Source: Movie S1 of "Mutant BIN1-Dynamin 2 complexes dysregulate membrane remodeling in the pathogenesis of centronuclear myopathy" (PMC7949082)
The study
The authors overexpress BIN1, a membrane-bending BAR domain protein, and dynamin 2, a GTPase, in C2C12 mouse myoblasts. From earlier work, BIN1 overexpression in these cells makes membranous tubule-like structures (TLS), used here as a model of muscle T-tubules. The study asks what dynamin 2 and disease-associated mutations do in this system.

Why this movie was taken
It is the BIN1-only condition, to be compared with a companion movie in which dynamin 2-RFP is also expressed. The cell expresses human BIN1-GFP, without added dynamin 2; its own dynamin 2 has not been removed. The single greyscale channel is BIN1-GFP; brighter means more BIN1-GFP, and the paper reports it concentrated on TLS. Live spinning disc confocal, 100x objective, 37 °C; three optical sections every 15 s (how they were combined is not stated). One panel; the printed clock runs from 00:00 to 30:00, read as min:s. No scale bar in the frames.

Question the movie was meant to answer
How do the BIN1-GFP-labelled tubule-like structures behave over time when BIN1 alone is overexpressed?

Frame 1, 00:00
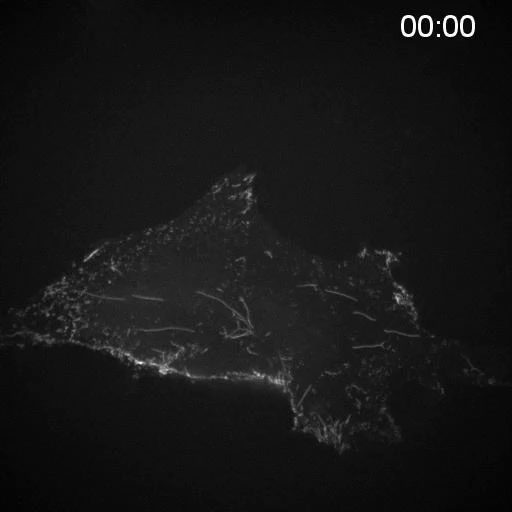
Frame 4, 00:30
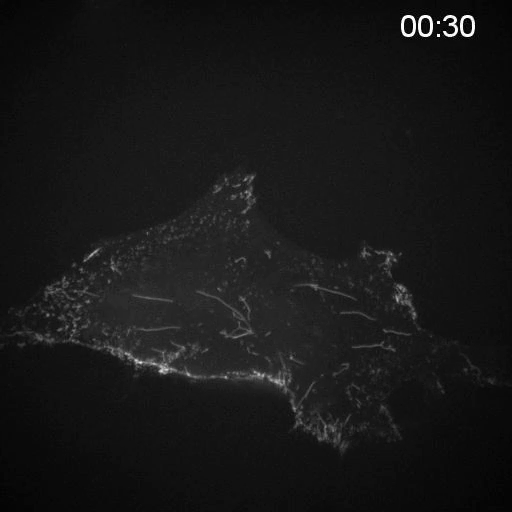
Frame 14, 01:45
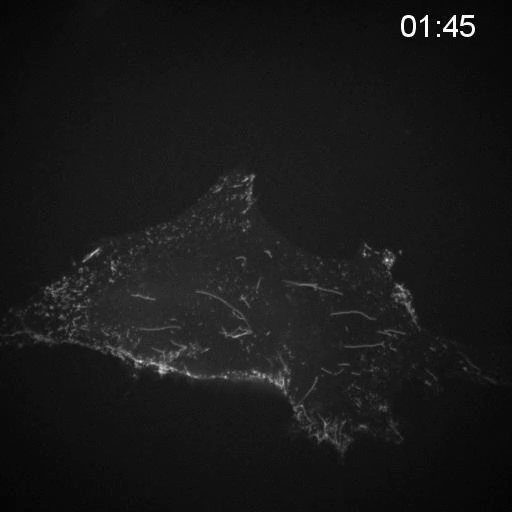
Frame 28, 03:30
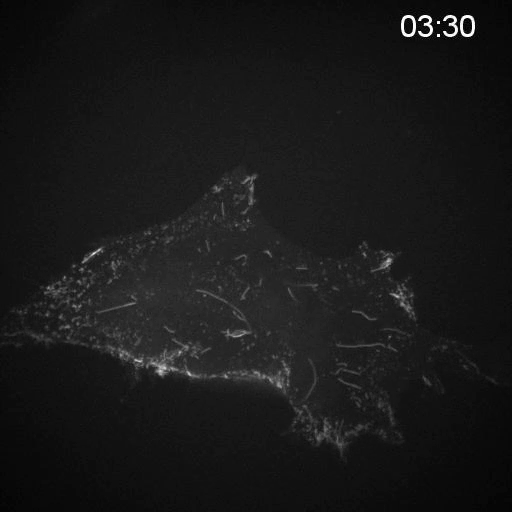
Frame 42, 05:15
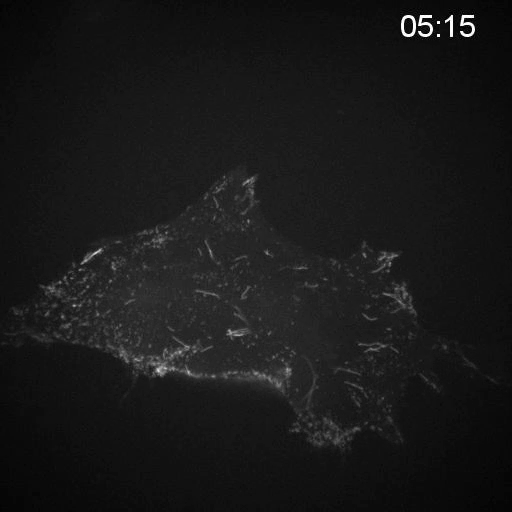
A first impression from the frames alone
The whole interior tubule population dips deeply and recovers, although single tubules seem independently controlled. Seen: long interior tubules are common at 00:00-02:30, mostly gone at about 12:45-14:00, and common again by 23:00-26:00. The BIN1-rich margin and peripheral puncta stay visible throughout. Independent growth and loss at each tip should average out across many tubules, so a shared dip hints at a cell-wide variable. Inference: this could be membrane tension, PI(4,5)P2, actin state, free BIN1, or a stress response early in imaging from which the cell recovers. With few tubules, chance is a real alternative. A small axial shift of the sampled sections is another, since margin and interior tubules may lie at different depths.

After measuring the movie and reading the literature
Long BIN1 tubules thin out, then return
In one muscle precursor cell making extra BIN1, the longest membrane tubules in the cell interior became scarce from about 6 to 14 minutes and then came back, but short tubules stayed, some tubules grew during the gap, and the dip is no deeper than independently behaving tubules could plausibly give.

What counts against the claim comes first. There is one BIN1-only cell, and the test that matters, shifting each whole tubule independently in time, gives p=0.07-0.55 in six settings, none below 0.05. A shared, cell-wide control is not shown.

BIN1 tubules are restless: the source paper reports that single ones repeatedly grow and shrink. The claim is that the whole interior population falls and recovers together.

Something does fall. Summed length of segments of at least 25 pixels drops from about 290-315 px at the start to 47-64 px between 8 and 14 min, and reaches 220-330 px at 18-20 min, at the two stricter thresholds. When tubules are kept whole the dip is shallower (233-298 to 139, or 327 to 82) and almost disappears at the loosest threshold. It is not an obvious imaging artefact: haze, sharpness, puncta and margin brightness hold steady, and artificial lines are found equally often early, in the dip and late.

The description needs correcting. Scarcity runs from about 6 to 14 min. It concerns long tubules; 12-18 px segments, puncta and total ridge signal barely change. It is not the whole interior: at most two of three regions and between two of seven and six of nine tiles dip relative to both before and after, and the left empties minutes before the right. At the site of the paper's Fig. 1E a tubule grows to a peak at 9-10 min, inside the dip, beside another that persists through it. The share of growing tracks is about as usual; the first minutes instead have more shrinking than growing.

My earlier chance tests were more favourable (tile shifts p=0.0003-0.016), but they cut tubules into fragments, and only 4 of 18 variance tests were below 0.05. Three of nine region-pair correlations were. With two to seven long tubules visible and a pattern picked by eye, I conclude that independent turnover, with early loss and later regrowth, is sufficient. Weak coupling is not excluded, since the whole-tubule test has little power.

The mechanism is untested. Actin disruption and tension are known to influence BIN1 tubules or BIN1 curvature sorting, but the movie has no reporter for either. Movie S2 is another condition and cannot replicate it.

The nearest known result is the source paper's own single-tubule dynamics; only the summed trace from this cell is added. Fig. S1 has no time course. More BIN1-only cells with full-depth stacks would decide.

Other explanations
1. Shared cell-wide variable (tension, PI(4,5)P2, actin, free BIN1) limiting tubule length: ~13%. For: fragment-based nulls, dip persists without the first 5 min (p=0.0003-0.014), regional correlations positive (r=0.36-0.59). Against: whole-tubule and region nulls, only 3 of 9 pairwise region correlations have p<0.05, middle region does not dip, growth continues. Tests it needs and that cannot be run: more BIN1-only cells, tension or lipid reporter. Haze stays at 36, so free BIN1 is not supported.
2. Start-of-imaging stress or settling, then recovery: ~10%. For: shrinkage excess and small haze rise early. Against: haze rise may be video encoding; no light-dose control.
3. Sampled-depth shift: ~5%. Against: sharpness, spots, haze, contrast, synthetic-line recovery unchanged; several tubules visibly retract from the tip. For: the central tubule fades and breaks in its middle at 4:45-5:15, so single tubules may leave the sampled depth. Full-depth stacks do not exist.
4. Bleaching, detector change or repeated frames: <2%.

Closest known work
PMC7949082 (source, opened): nearest. Same cell; single tubules repeatedly grow and shrink. Left as new: only the summed-length trace of this one cell and its test against independence.
PMC3995651 (opened, passages): BIN1 N-BAR in C2C12; latrunculin A makes new tubules appear live, and curvature sorting scales with tension in vitro. Shows actin state can change tubule formation; drug-induced, no spontaneous dip in the passages read.
PMC5762918 (opened, passages): FBP17 cortical waves in immune cells, reversibly inhibited by osmotic shock. Collective BAR-protein behaviour; different protein, no long tubules.
PMC11082164 (opened, passages): BIN1 in C2C12, filopodia and membrane-to-cortex links; no tubule population dynamics found.
PMC8505629 (opened, passages; abstract): membrane tension counteracts BAR assembly in cancer and epithelial cells; no tubule time course found.
PMC9181712 (opened, keyword passages): review; no collective tubule dynamics found.
Searches returned no report of a spontaneous cell-wide dip.

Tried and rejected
Cell-wide coupling as an established result: rejected after the whole-tubule null contradicted the fragment-based nulls. Loss of signal or focus as the cause. Detector bias. General shutdown of growth. Cell area as a correlate (67.6-69.9 k px after the first 2 min, no matching dip). Repeat in Movie S2 (different condition). Births per minute fall in the dip at the strictest threshold (6.6 then 4.0, 3.4) but not consistently at others, and the first bin includes tubules already present at frame 1; first crossings of 25 px likewise show no consistent dip.

